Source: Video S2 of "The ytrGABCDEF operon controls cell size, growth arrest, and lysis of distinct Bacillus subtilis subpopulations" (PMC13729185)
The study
The authors examine the ytrGABCDEF operon of the bacterium Bacillus subtilis, which encodes putative ABC transporter proteins and whose function is unclear. They compare deletion mutants with the wild type by microscopy at different temperatures.

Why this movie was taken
It is one of a series of time-lapses, one strain per movie, following live single cells. This strain is PH5 (ΔytrA). It lacks the repressor YtrA, so the rest of the operon is expressed constitutively. Overnight cultures grown at 37°C were diluted into fresh medium, grown in liquid at 24°C for 4 h, re-adjusted to OD600 0.05 and spotted on a thin film of 1.2% agarose with 10% LB under a coverslip. Imaging was at 24°C. Single panel, phase contrast only, no fluorescent marker; cells appear dark on a grey background. One image every 5 min for 6 h (73 frames). Field of view 134.5 µm, about 0.11 µm per pixel at 1200 pixels; no clock or scale bar is visible in the frames seen.

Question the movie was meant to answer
What does each cell present at the start do over the six hours, in growth, division, shape, size and phase density?

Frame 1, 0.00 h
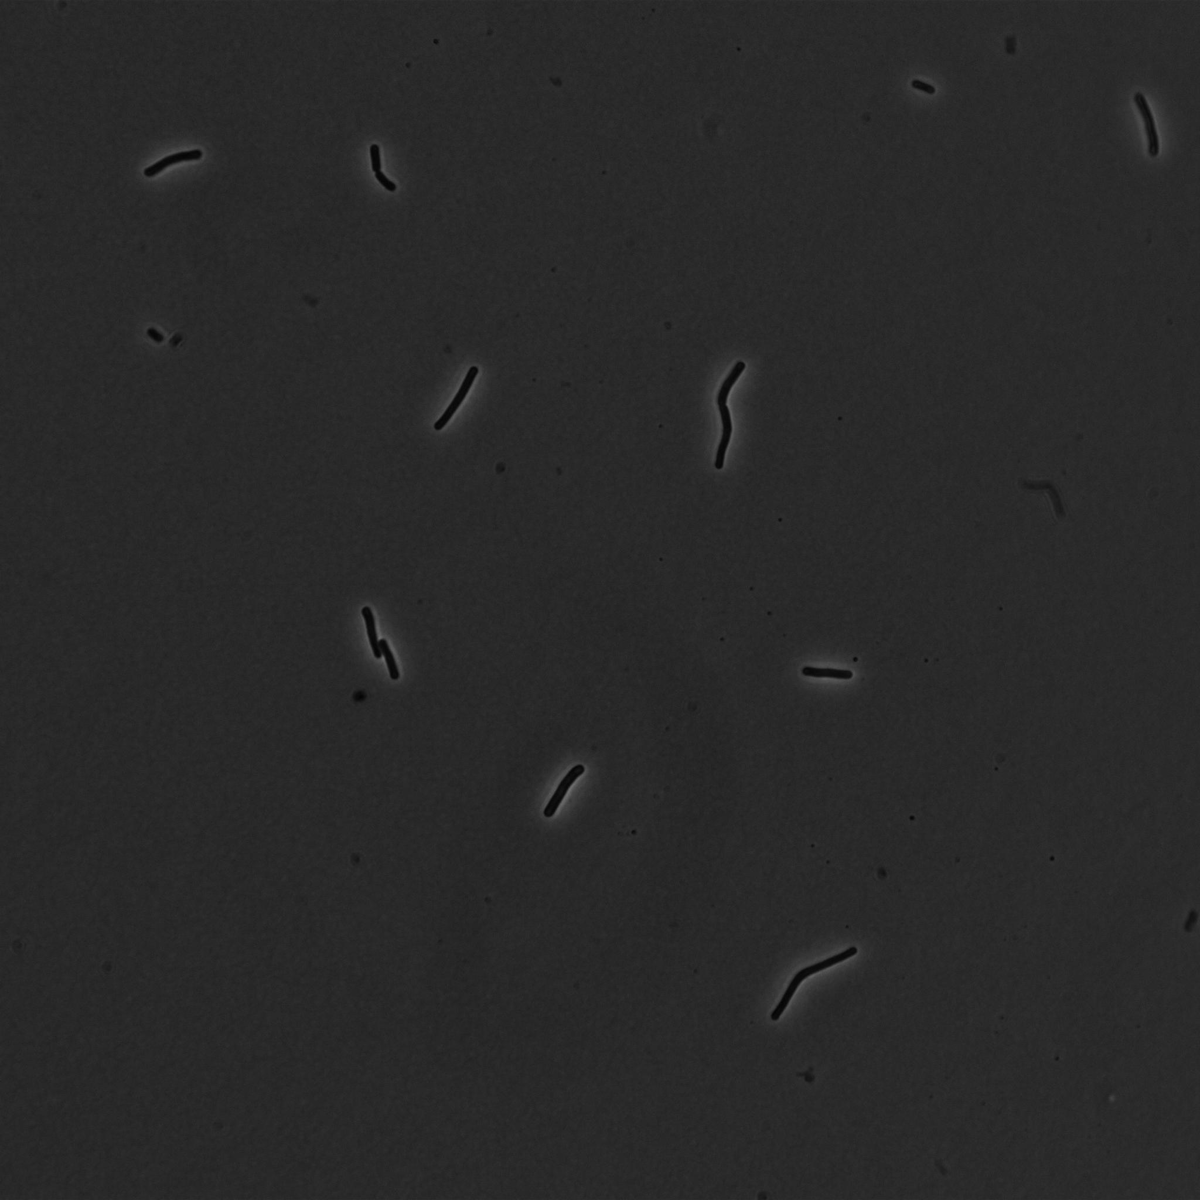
These are isolated *Bacillus subtilis* rods, each a turgid cytoplasm held in shape by a peptidoglycan wall. In this species, the elongation machinery inserts new wall along the cylinder while autolysins open the old wall. FtsZ then directs a septum at midcell, and daughters often stay joined as chains until the septal wall is cut. Phase contrast reports dry mass, so an intact, protein-rich cell is dark and a cell that has leaked its contents turns pale.

Without the repressor YtrA, these cells should make the remaining Ytr proteins, including the putative ABC transporter components, constitutively. In other work at 37°C, a *ytrA* mutant built a thicker wall, about 31 nm against 21 nm in the wild type [PMC8060467]. The movie asks whether losing YtrA alters growth, division or integrity at 24°C, after four hours already spent at that temperature.

At the start most cells look intact: uniformly dark, smooth-sided rods of about 5.5 to 8 µm. Most look about 0.7 to 0.8 µm wide, but one rod near the middle is clearly wider, about 0.9 µm. Two longer, bent cells reach roughly 13 µm and are probably unseparated chains, since sharp bends often mark septa, though phase contrast alone cannot show the cross-walls. One pair lies with its ends overlapping, probably recently separated sisters, and a small doublet is hinged at a notch between two cells of under 3 µm each. A few bodies are only 2 to 2.5 µm long. The bent, pale outline is not a lysed cell but a mark in the optics, since it sits unchanged in the wild-type movie too. Growth rate cannot be judged yet.

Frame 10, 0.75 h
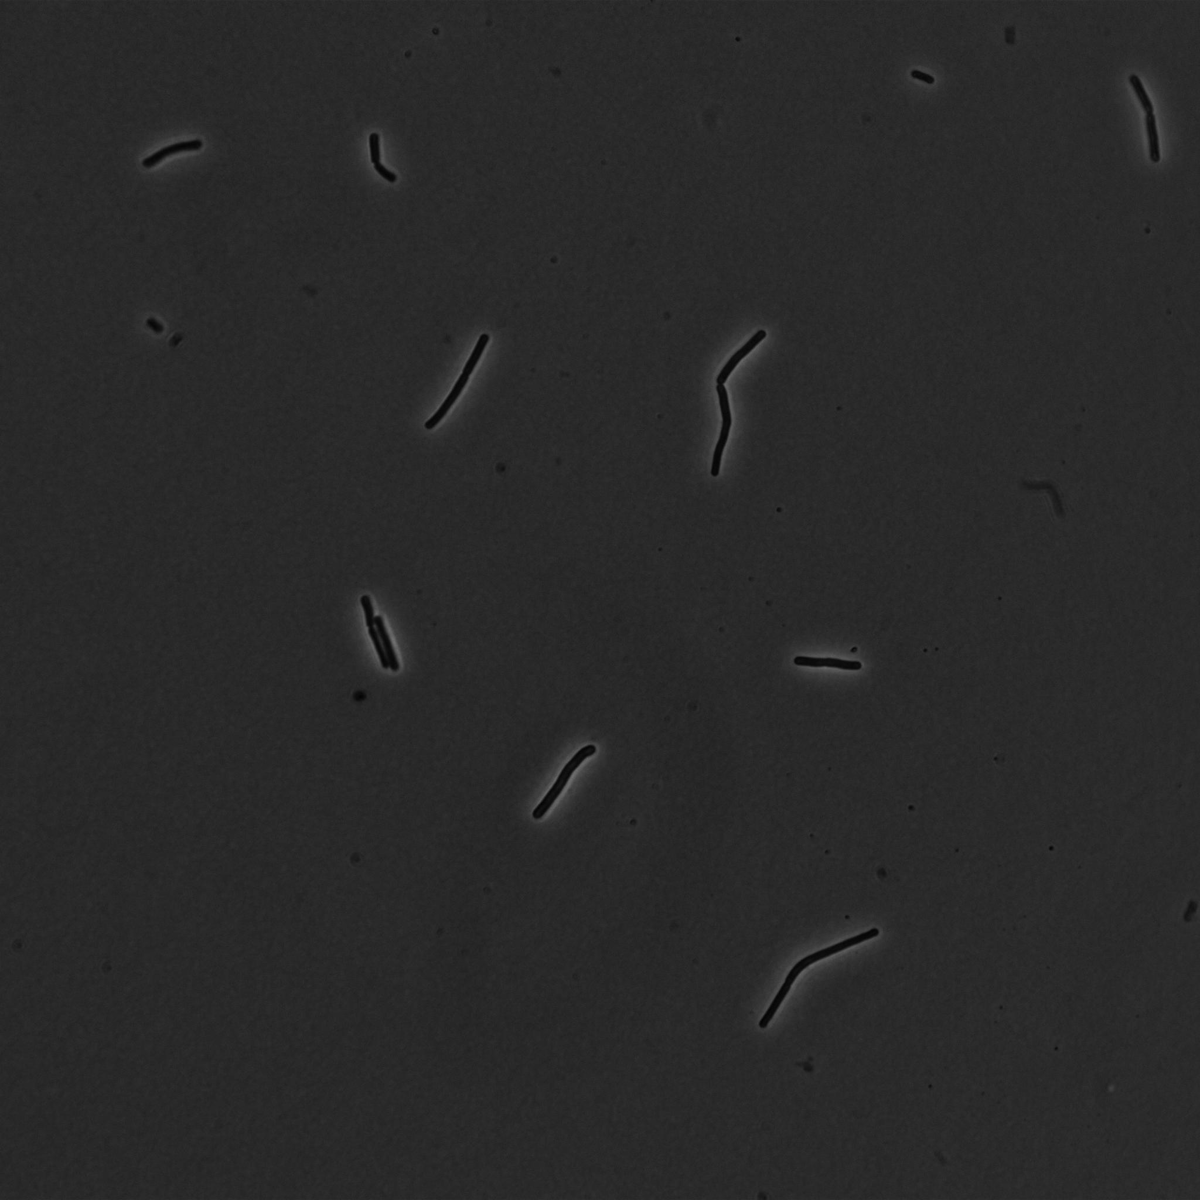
Most of these cells are growing and dividing, so constitutive *ytr* expression does not prevent wall synthesis at 24°C. The growing rods, including both long bent chains, have lengthened by roughly 1.35 to 1.5-fold in 45 min. That implies a doubling time of about 75 to 105 min if the rate holds. They elongate steadily with little change in width and stay dark, as expected when insertion along the cylinder keeps pace with biomass and the wall holds.

Division is also proceeding: narrow notches have appeared in several rods, most clearly at the upper bend of the central chain and in the rod near the field edge, which now hinges there. These are probably septa being split, which supports reading the central bent cell as a chain. The overlapping pair elongates side by side.

A second group is not growing, or hardly so: one curved rod of normal length, the small bent doublet and the shortest bodies have barely changed. The rod and doublet remain dark, so they look arrested rather than lysed, whether dormant, damaged or dead.

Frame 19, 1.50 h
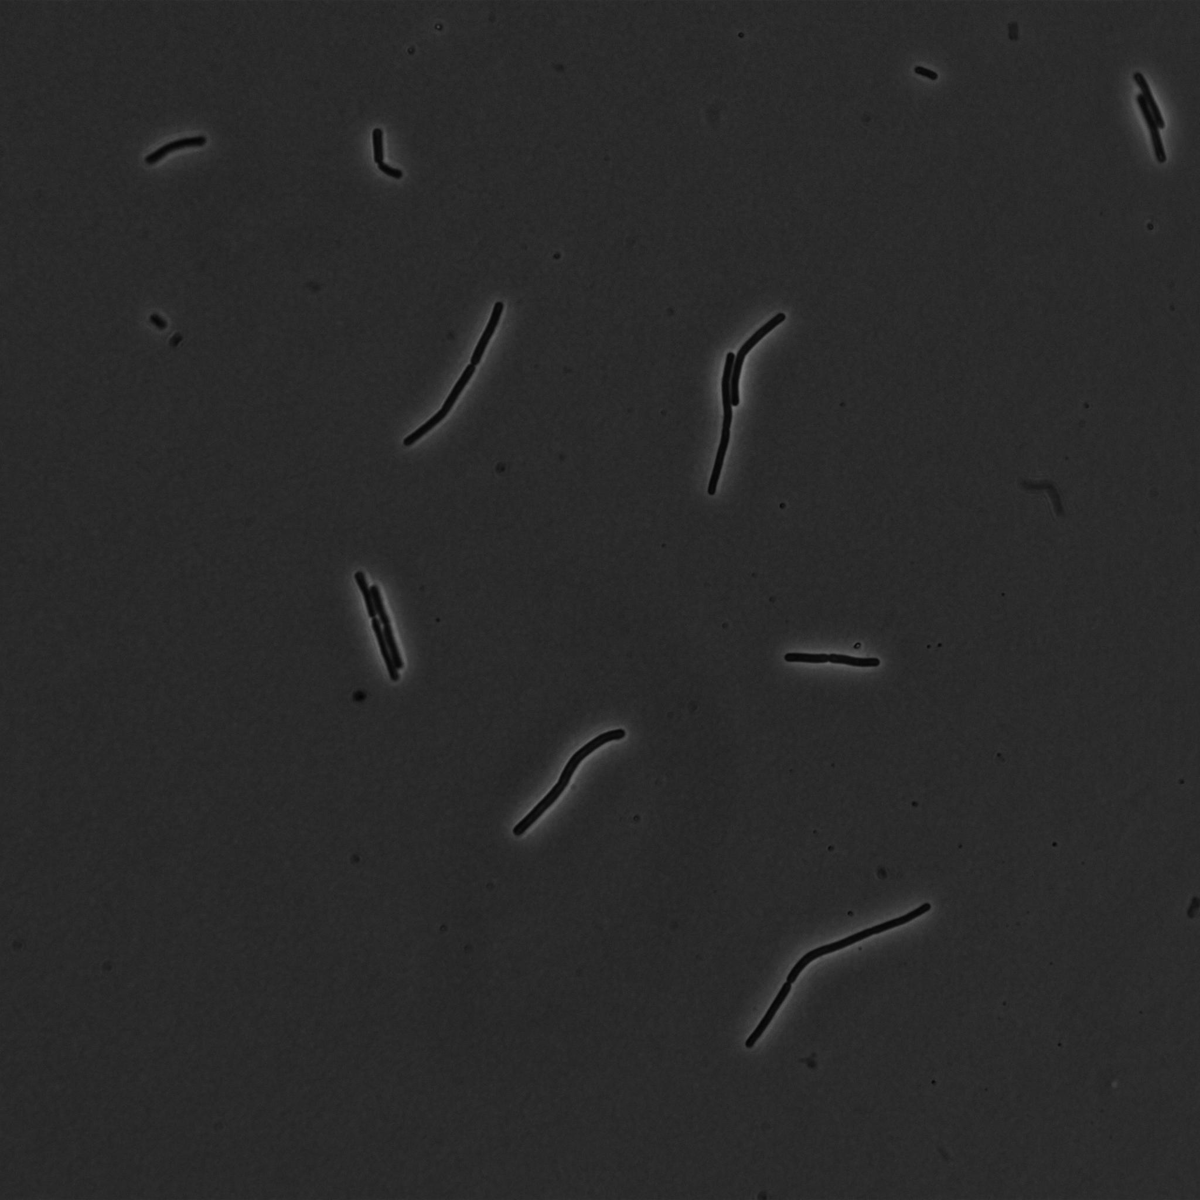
The growing cells are turning chains into separate daughters while elongation continues undiminished. Their lengths increased about 1.4 to 1.65-fold over this interval, a doubling time of roughly 65 to 95 min with the horizontal rod slowest, still at near-constant width.

In the pair at the field edge, and then in the central chain, the link between sisters gave way by about 1.0 to 1.2 h. The new poles then slipped past one another and the daughters began lying side by side. Autolysins probably thinned the shared septal wall until it could no longer withstand the push of end-to-end growth against the agarose.

New or deeper notches mark division sites in other growing cells, including midcell of the horizontal rod. The lower long chain is notched just beside its smooth bend, so that bend itself need not be a septum. One rod now reaches about 17 µm without a clear notch; it may contain uncleaved septa or be dividing late.

The curved rod and shortest bodies remain static, and the doublet has gained at most a few tenths of a micrometre since 0.75 h. No growing cell has turned pale, so no lysis is evident among them.

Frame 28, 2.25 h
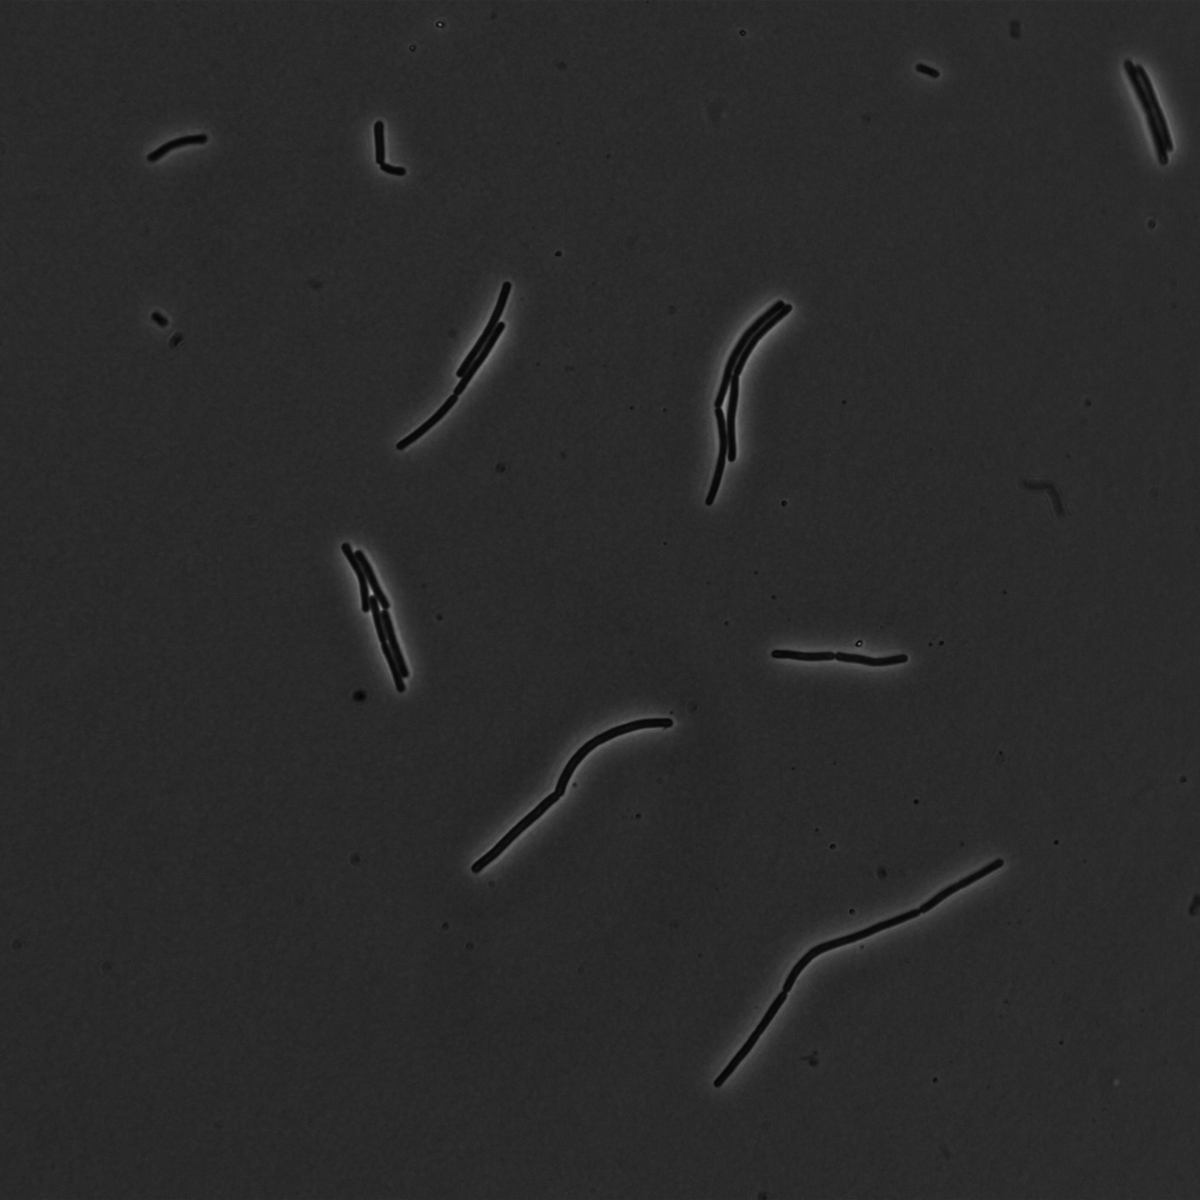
The growing cells keep elongating at about the same pace (1.45 to 1.7-fold, or one doubling in roughly 60 to 85 min) and are cutting apart more of their chains. In the upper chain the link between two sisters failed at about 1.8 h. Their new poles slipped past each other, so continued elongation now slides the daughters alongside one another. The left-hand pair has become a four-cell cluster whose linked sisters parted and splayed by about 2.2 h, and the edge pair now lies fully side by side.

The rod that was unnotched at 17 µm now reaches about 28 µm and hinges sharply near midcell, probably at a late-cleaved septum. One hinge in 28 µm fits delayed separation, but late septation is still possible because phase contrast hides uncleaved cross-walls. The lower chain, about 42 µm, gained a second notch.

The curved rod and shortest bodies remain static. The small doublet is not fully arrested: one arm has lengthened to a little over 4 µm and its hinge has tightened. No growing cell has paled.

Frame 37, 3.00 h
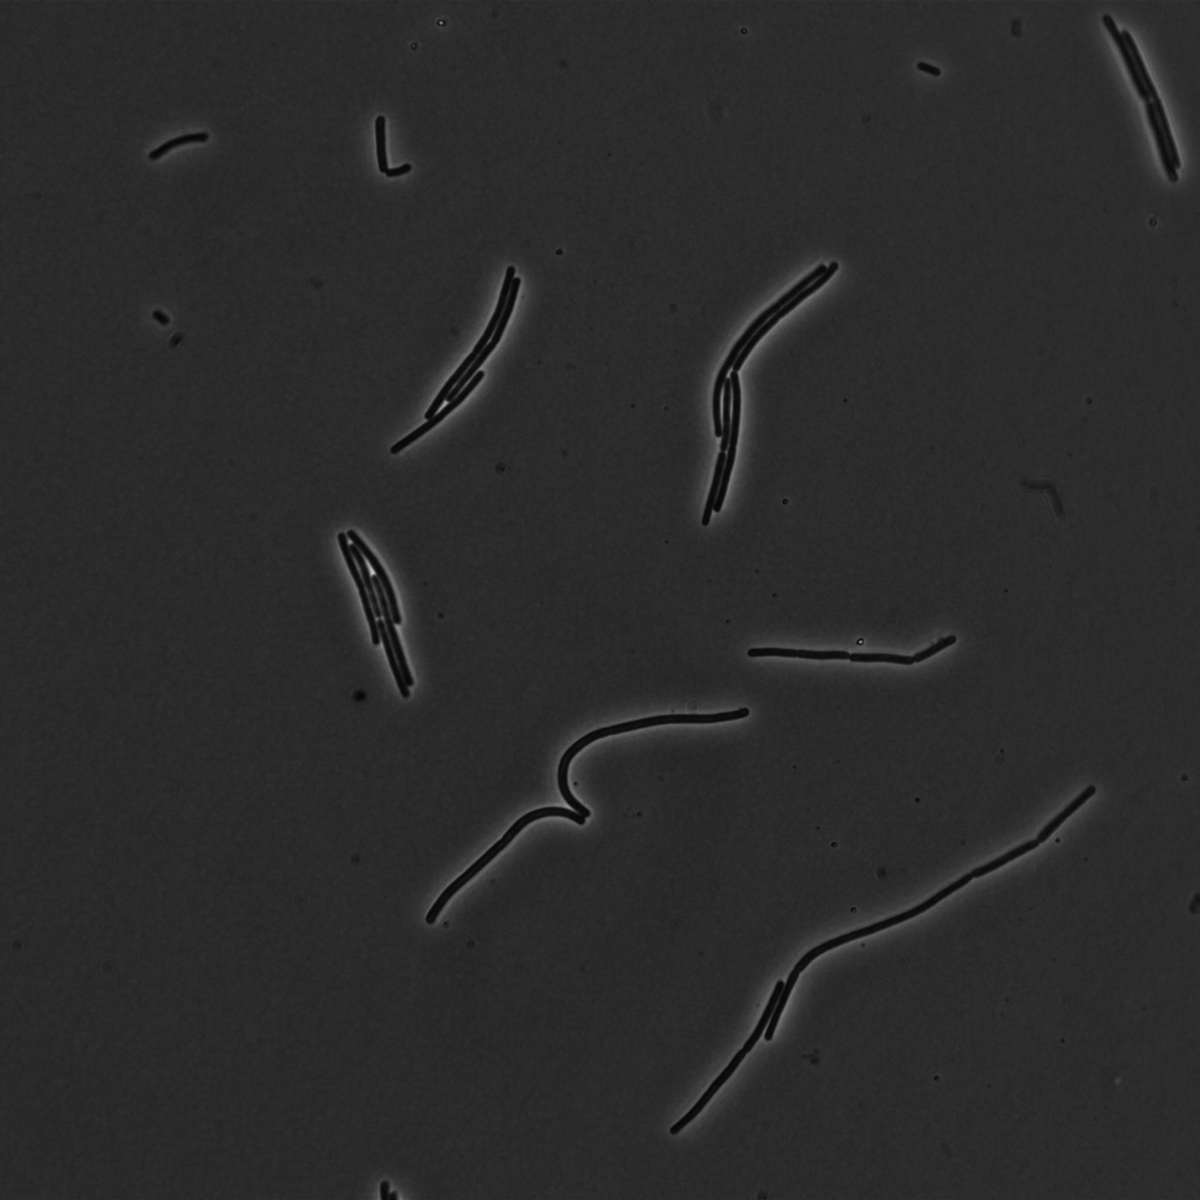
The growing cells keep extending and are still sharing their mass among daughters, at an undiminished or slightly faster pace: most lineages lengthened about 1.55 to 1.8-fold, doubling in roughly 55 to 75 min. The long hinged chain, the fastest, is now about 50 µm. Its halves fold into a tight V at the hinge, probably because drag along each half leaves growth to compress the chain, which buckles at its weak septal link.

Elsewhere such links gave way. In the two upper chains this happened by about 2.5 to 2.7 h, and in the lower chain by about 2.8 h, with the freed poles sliding into overlap. Both edge daughters and the horizontal chain have gained new notches, so cleavage continues.

The small doublet's longer arm has now clearly begun to grow, about 1.3 to 1.4-fold since 2.25 h, while the shorter has not, so joined sisters differ in fate. The curved rod and shortest bodies remain arrested, and no growing cell has paled.

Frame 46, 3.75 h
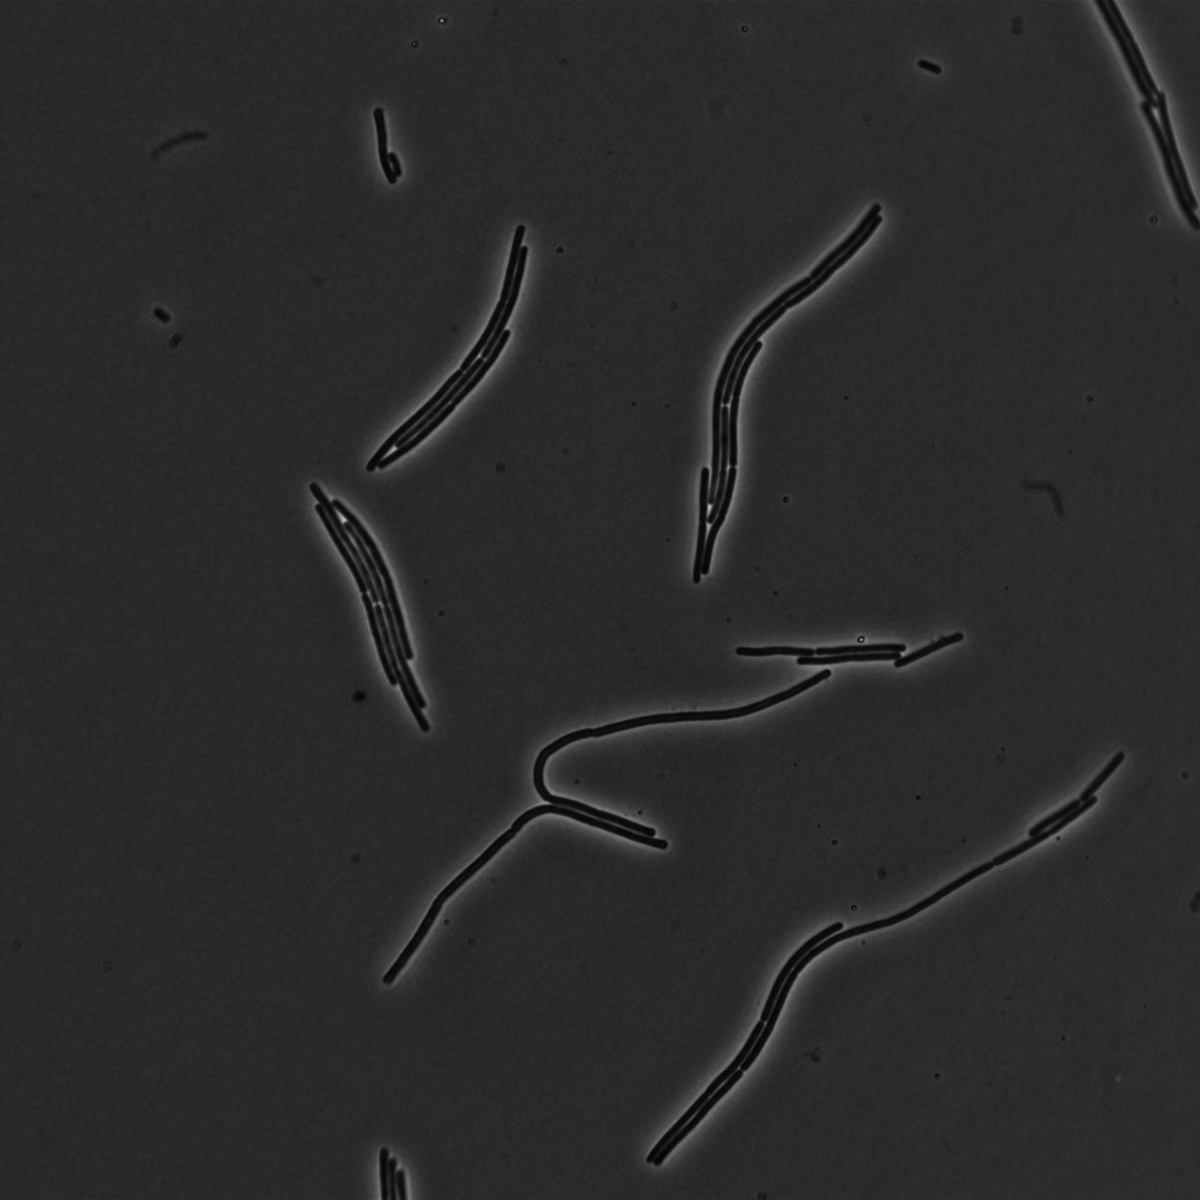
The one long-arrested rod has lysed. The curved rod, unchanged for three hours, was still dark at about 3.17 h but pale by 3.25 h and has stayed so, so it lost most of its cytoplasmic mass within minutes. Its outline kept its curve and length, suggesting that the wall was breached without being dismantled. This argues against harmless dormancy. Autolysins cutting a wall the cell no longer repaired could explain it, but one cell that never grew cannot be tied to loss of YtrA.

Growing cells stay dark and lengthened about 1.6 to 1.8-fold, doubling in roughly 53 to 65 min. In the hinged chain, growth drove the folded ends outward as parallel arms. Their tips are now offset, so the link has probably been cut, leaving halves of about 51 and 40 µm that are still largely uncleaved.

Links failed in the horizontal chain by 3.17 h, and near the end of the lower chain by about 3.5 h. The small doublet's longer arm grew about 1.4-fold, while its non-growing sister folded against it.

